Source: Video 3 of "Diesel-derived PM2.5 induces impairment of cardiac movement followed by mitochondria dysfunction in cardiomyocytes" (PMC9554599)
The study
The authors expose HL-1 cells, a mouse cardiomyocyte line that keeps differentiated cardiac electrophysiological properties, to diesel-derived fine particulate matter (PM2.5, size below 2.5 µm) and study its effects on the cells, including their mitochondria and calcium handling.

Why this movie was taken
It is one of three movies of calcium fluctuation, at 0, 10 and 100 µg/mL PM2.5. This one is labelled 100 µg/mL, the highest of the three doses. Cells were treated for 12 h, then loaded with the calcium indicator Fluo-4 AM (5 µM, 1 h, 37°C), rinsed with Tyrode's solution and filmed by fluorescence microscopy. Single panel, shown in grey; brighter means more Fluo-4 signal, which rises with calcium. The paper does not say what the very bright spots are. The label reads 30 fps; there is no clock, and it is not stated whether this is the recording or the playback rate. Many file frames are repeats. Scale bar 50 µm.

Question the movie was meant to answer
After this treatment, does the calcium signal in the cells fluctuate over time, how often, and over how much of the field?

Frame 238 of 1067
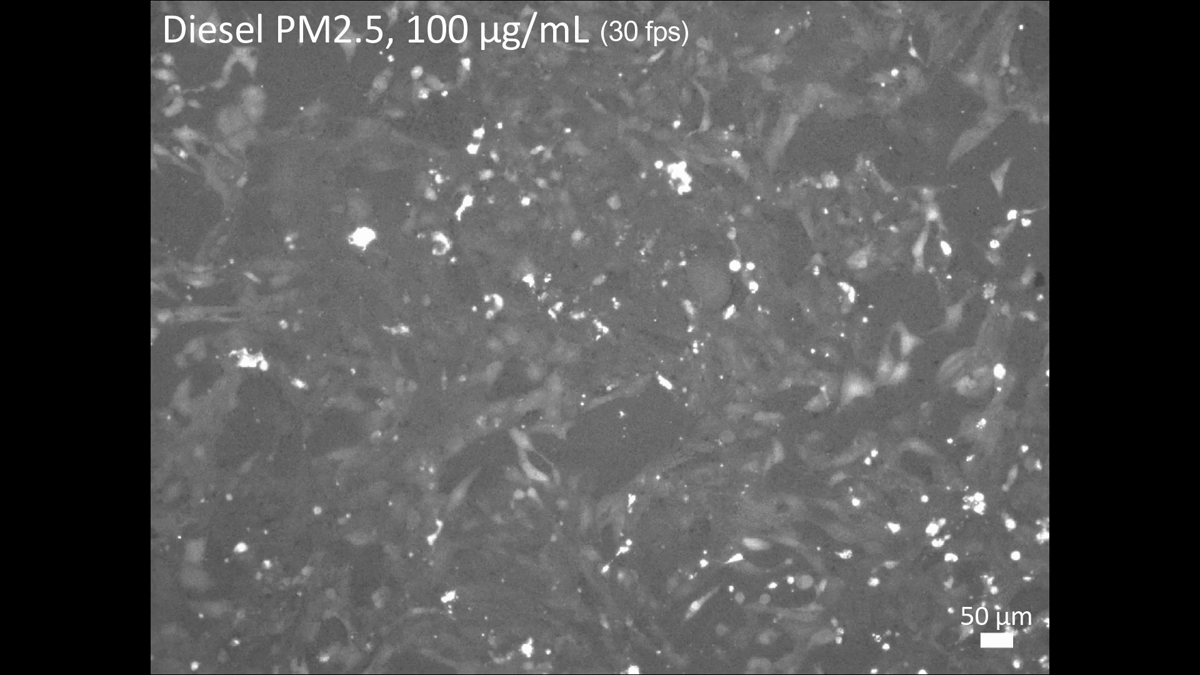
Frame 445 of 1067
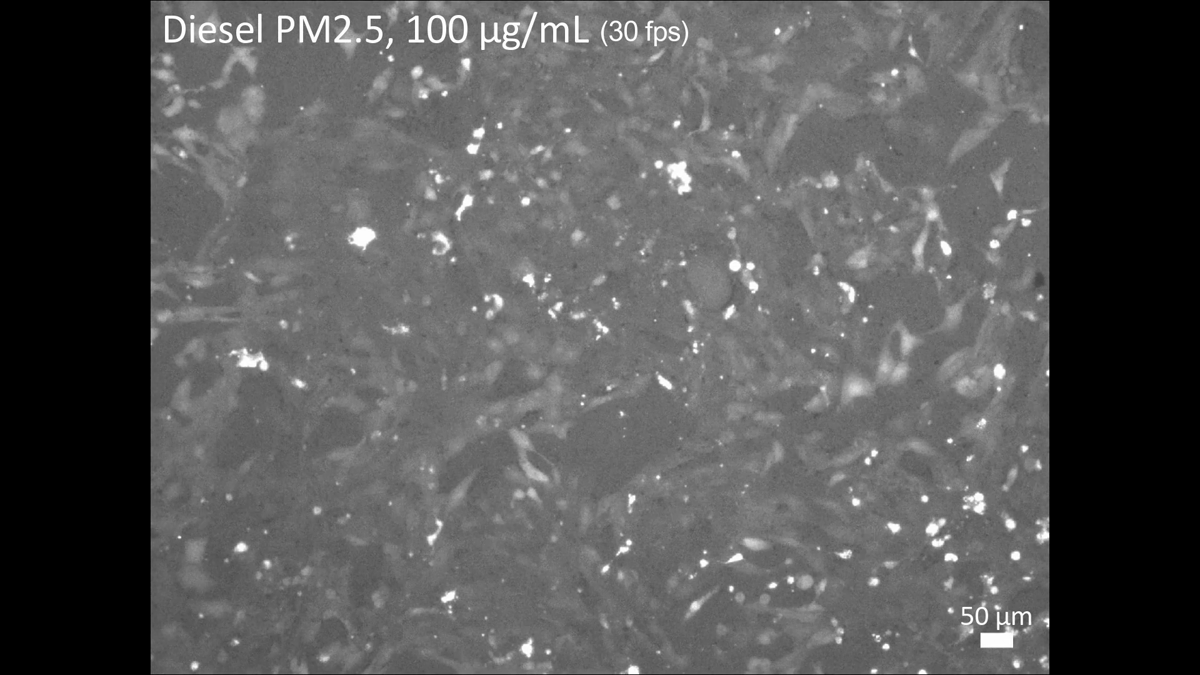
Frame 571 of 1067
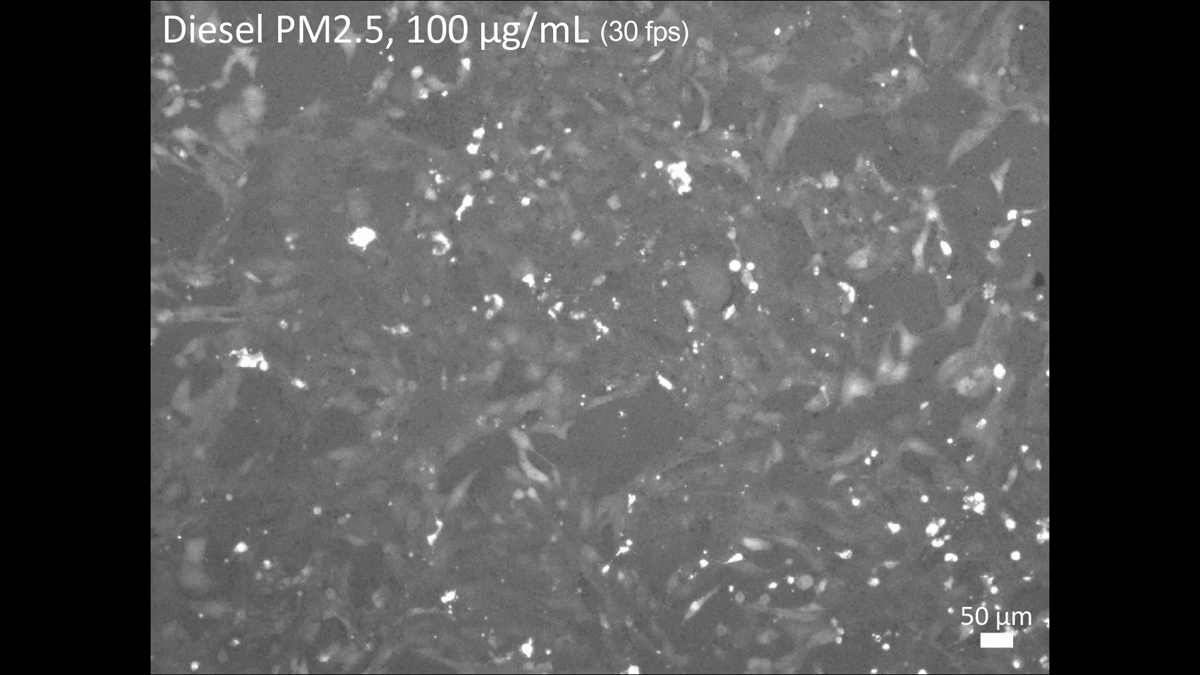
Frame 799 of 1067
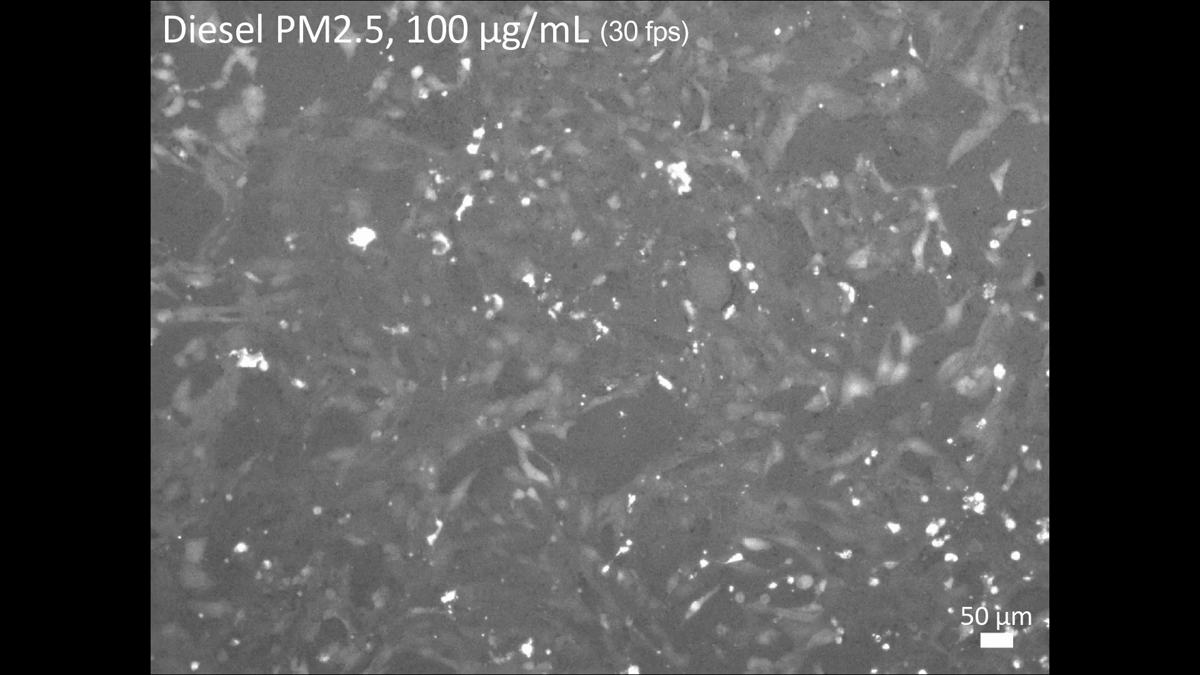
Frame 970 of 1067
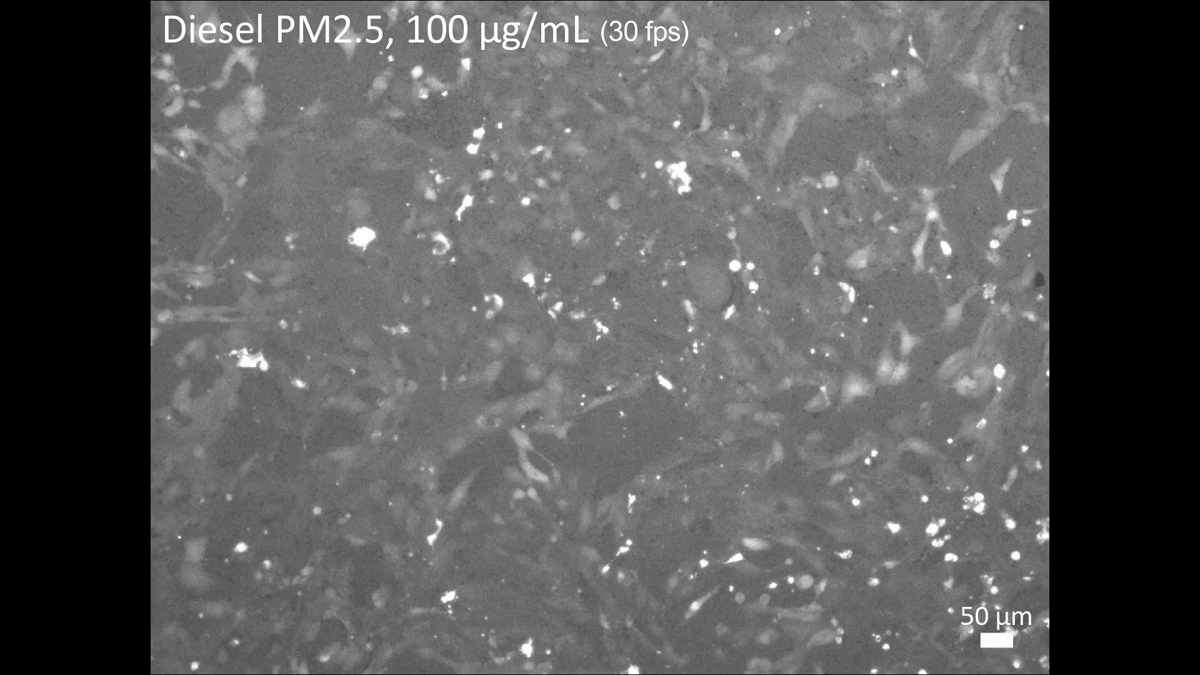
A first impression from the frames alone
The two 'independent' clocks may pull on each other: their ratio sits near 5:4, then near 4:3. My notes call these pacemakers unlinked, but the logged onsets fit that poorly. They meet within about 2 file frames on five successive occasions (191/190, 415/417, 639/639, 811/811, 983/985). Between meetings the right-edge and upper-middle cells complete 5:4, 5:4, 4:3 and 4:3 beats. Perfectly regular clocks of about 57 and 44.4 frames should miss by about 6 frames after each 5:4 or 4:3 cycle, and by about 12 after two alike. The right-edge interval also shortens slightly, from about 45.5 frames (7 to 507) to about 43.8 (507 to 1033). A drift through the two ratios is possible, but a pause near each is what weakly coupled oscillators do (established theory). The inference is weak electrical, mechanical or paracrine coupling, which would make the layer poorly coupled rather than disconnected. Onsets are coarse, so this could be chance.

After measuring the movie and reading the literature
Two beating cell groups meet by chance
Two groups of cultured heart cells in one dish flash with calcium at different rates, and their five near-coincidences are no more than unlinked, slightly irregular rhythms would give, although a very weak link cannot be ruled out.

The first reader proposed that two groups of HL-1 cells beating at different rates pull on each other, because their beats met five times and completed 5:4, 5:4, 4:3 and 4:3 cycles in between. The tests that claim needs are coincidence counts and locking against shuffled rhythms, and dependence of one rhythm on the other's phase. For the pair it names, the right edge and the upper-middle cells, none clearly supports it. Pacing and blockers cannot be tried here.

The two rhythms are real: an upper-middle domain at about 56 file frames and a lower and right-edge domain at about 44. Both other movies, including the untreated control, also contain two periods.

All five meetings lie within 4 frames by one onset method, 3 of 5 within 2. By a second method only 3 of 19 upper-middle beats lie within 4 frames of a right-edge beat, where shuffled intervals give 3.2. Intervals scatter by 2.2-2.5 frames, so over a 5:4 or 4:3 cycle 6-7 frames of uncertainty build up, as much as the misses the reader expected. Lower-middle cells, which keep the right-edge rate, meet the upper-middle group at other times.

Locking is borderline, not absent. Whole-movie 5:4 and 4:3 indices give p=0.06 and 0.07. In the reader's own windows the joint index gives p=0.042, but those windows came from the same data; with the switch point free p=0.15, and true locking would score higher. Neither rhythm's interval depends significantly on the other's phase for this pair. A 3-frame effect on the upper-middle cells would be found 80-94% of the time, a 2-frame effect only 46-67%.

One unplanned test came out positive. Lower-middle intervals vary with upper-middle phase by about 1.75 frames, 1 of 6 directed tests after correction (p=0.006). Simulated stray light and sampling rarely or never reproduce it, and lower right cells show a weaker trend. Against it, the effect is smaller than one image interval, clear only in the first half, absent in the upper right edge, and not significant in the other movies, which had little power.

The source paper reports only pooled rate and active area (Figure 6). Independent rhythms with intermittent synchrony are known in cultured heart cells (PMC3123623).

Seen: two rhythms and chance-level meetings at the right edge. Untested: electrical, mechanical or paracrine coupling, and whether the domains are truly disconnected. I therefore reject the meetings as evidence of coupling, while a link of a few per cent of a period stays open.

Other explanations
1. Weak one-way influence of A on the lower-middle cells. About 20%. FOR: 1 of 6 directed tests in this movie is positive after correction: lower-middle interval on A phase, R2 0.50, amplitude 1.75 frames, p=0.001-0.002, corrected for six tests p=0.006. It survives A-light subtraction (0.56), uniform image times (0.47) and another onset method (0.55); a period scan peaks at 57.0 (p=0.019) and leak simulations reach it in at most 0.7% of runs, sampling simulations not at all. The lower right cells show a weaker trend (R2 0.22-0.30, p=0.04-0.09, corrected p=0.20). AGAINST: unplanned; first half 0.71 (p=0.008), second 0.33 (p=0.20); absent in the upper right edge (0.03, p=0.76; power 65% for 1.75 frames); lower-middle and right-edge intervals hardly correlate (0.07), showing much onset noise; no decline with distance from A across tiles; smaller than one image interval.
2. Smooth drift through both ratios, compatible with the main reading: right direction, not significant, not needed.
3. True 5:4 then 4:3 locking, below 5%: indices fall short of simulated locking, although the fixed-window p is 0.042.
4. Optical leak causing rival 1: A-locked light is 7% of the lower-middle swing; simulated leak is too weak, but real leak may be less uniform than simulated.

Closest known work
Nearest: PMC3123623 (opened): cultured cardiomyocytes beat independently before contact, then synchronise through a fibroblast and sometimes lose synchrony. Same: separate rhythms and intermittent coupling. Different: single-cell networks and 1:1 synchrony. What would be left as new is only a small timing effect between unlocked HL-1 domains, if real.
PMC12900431 (opened): phase response curves, N:M locking of paced iPSC-cardiomyocyte spheroids, modulated parasystole. Different: imposed stimuli and patient ECG.
PMC4452796 (opened): unstable activation sites in rat monolayers, related to connexin-43; no locking in the passages read.
PMC3938655 (opened): HL-1 clones and conduction; no two-rhythm analysis in the passages read.
PMC5684290 (abstract only): coupled cells tune to the steadier cell.

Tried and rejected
Re-timing by image index worsened linear fits of the fast clock (residual 3.1-3.4 to 3.6-4.0), so it is only a check. Nominally positive results not relied on: lower-middle coincidences within 2 and 3 frames (4 and 5 of 19; p=0.035, 0.027) but not 4 or 6 (p=0.11, 0.63); lower-middle chains within 2 frames of 4 meetings (p=0.013) and within 4 frames of 5 (p=0.075); lower-middle 1:1 index 0.12 (p=0.007), very small in size. Shuffled A trains barely alter A's phase (R2 median 0.49), so they cannot serve as a null and cannot show that the phase effect tracks individual A beats.

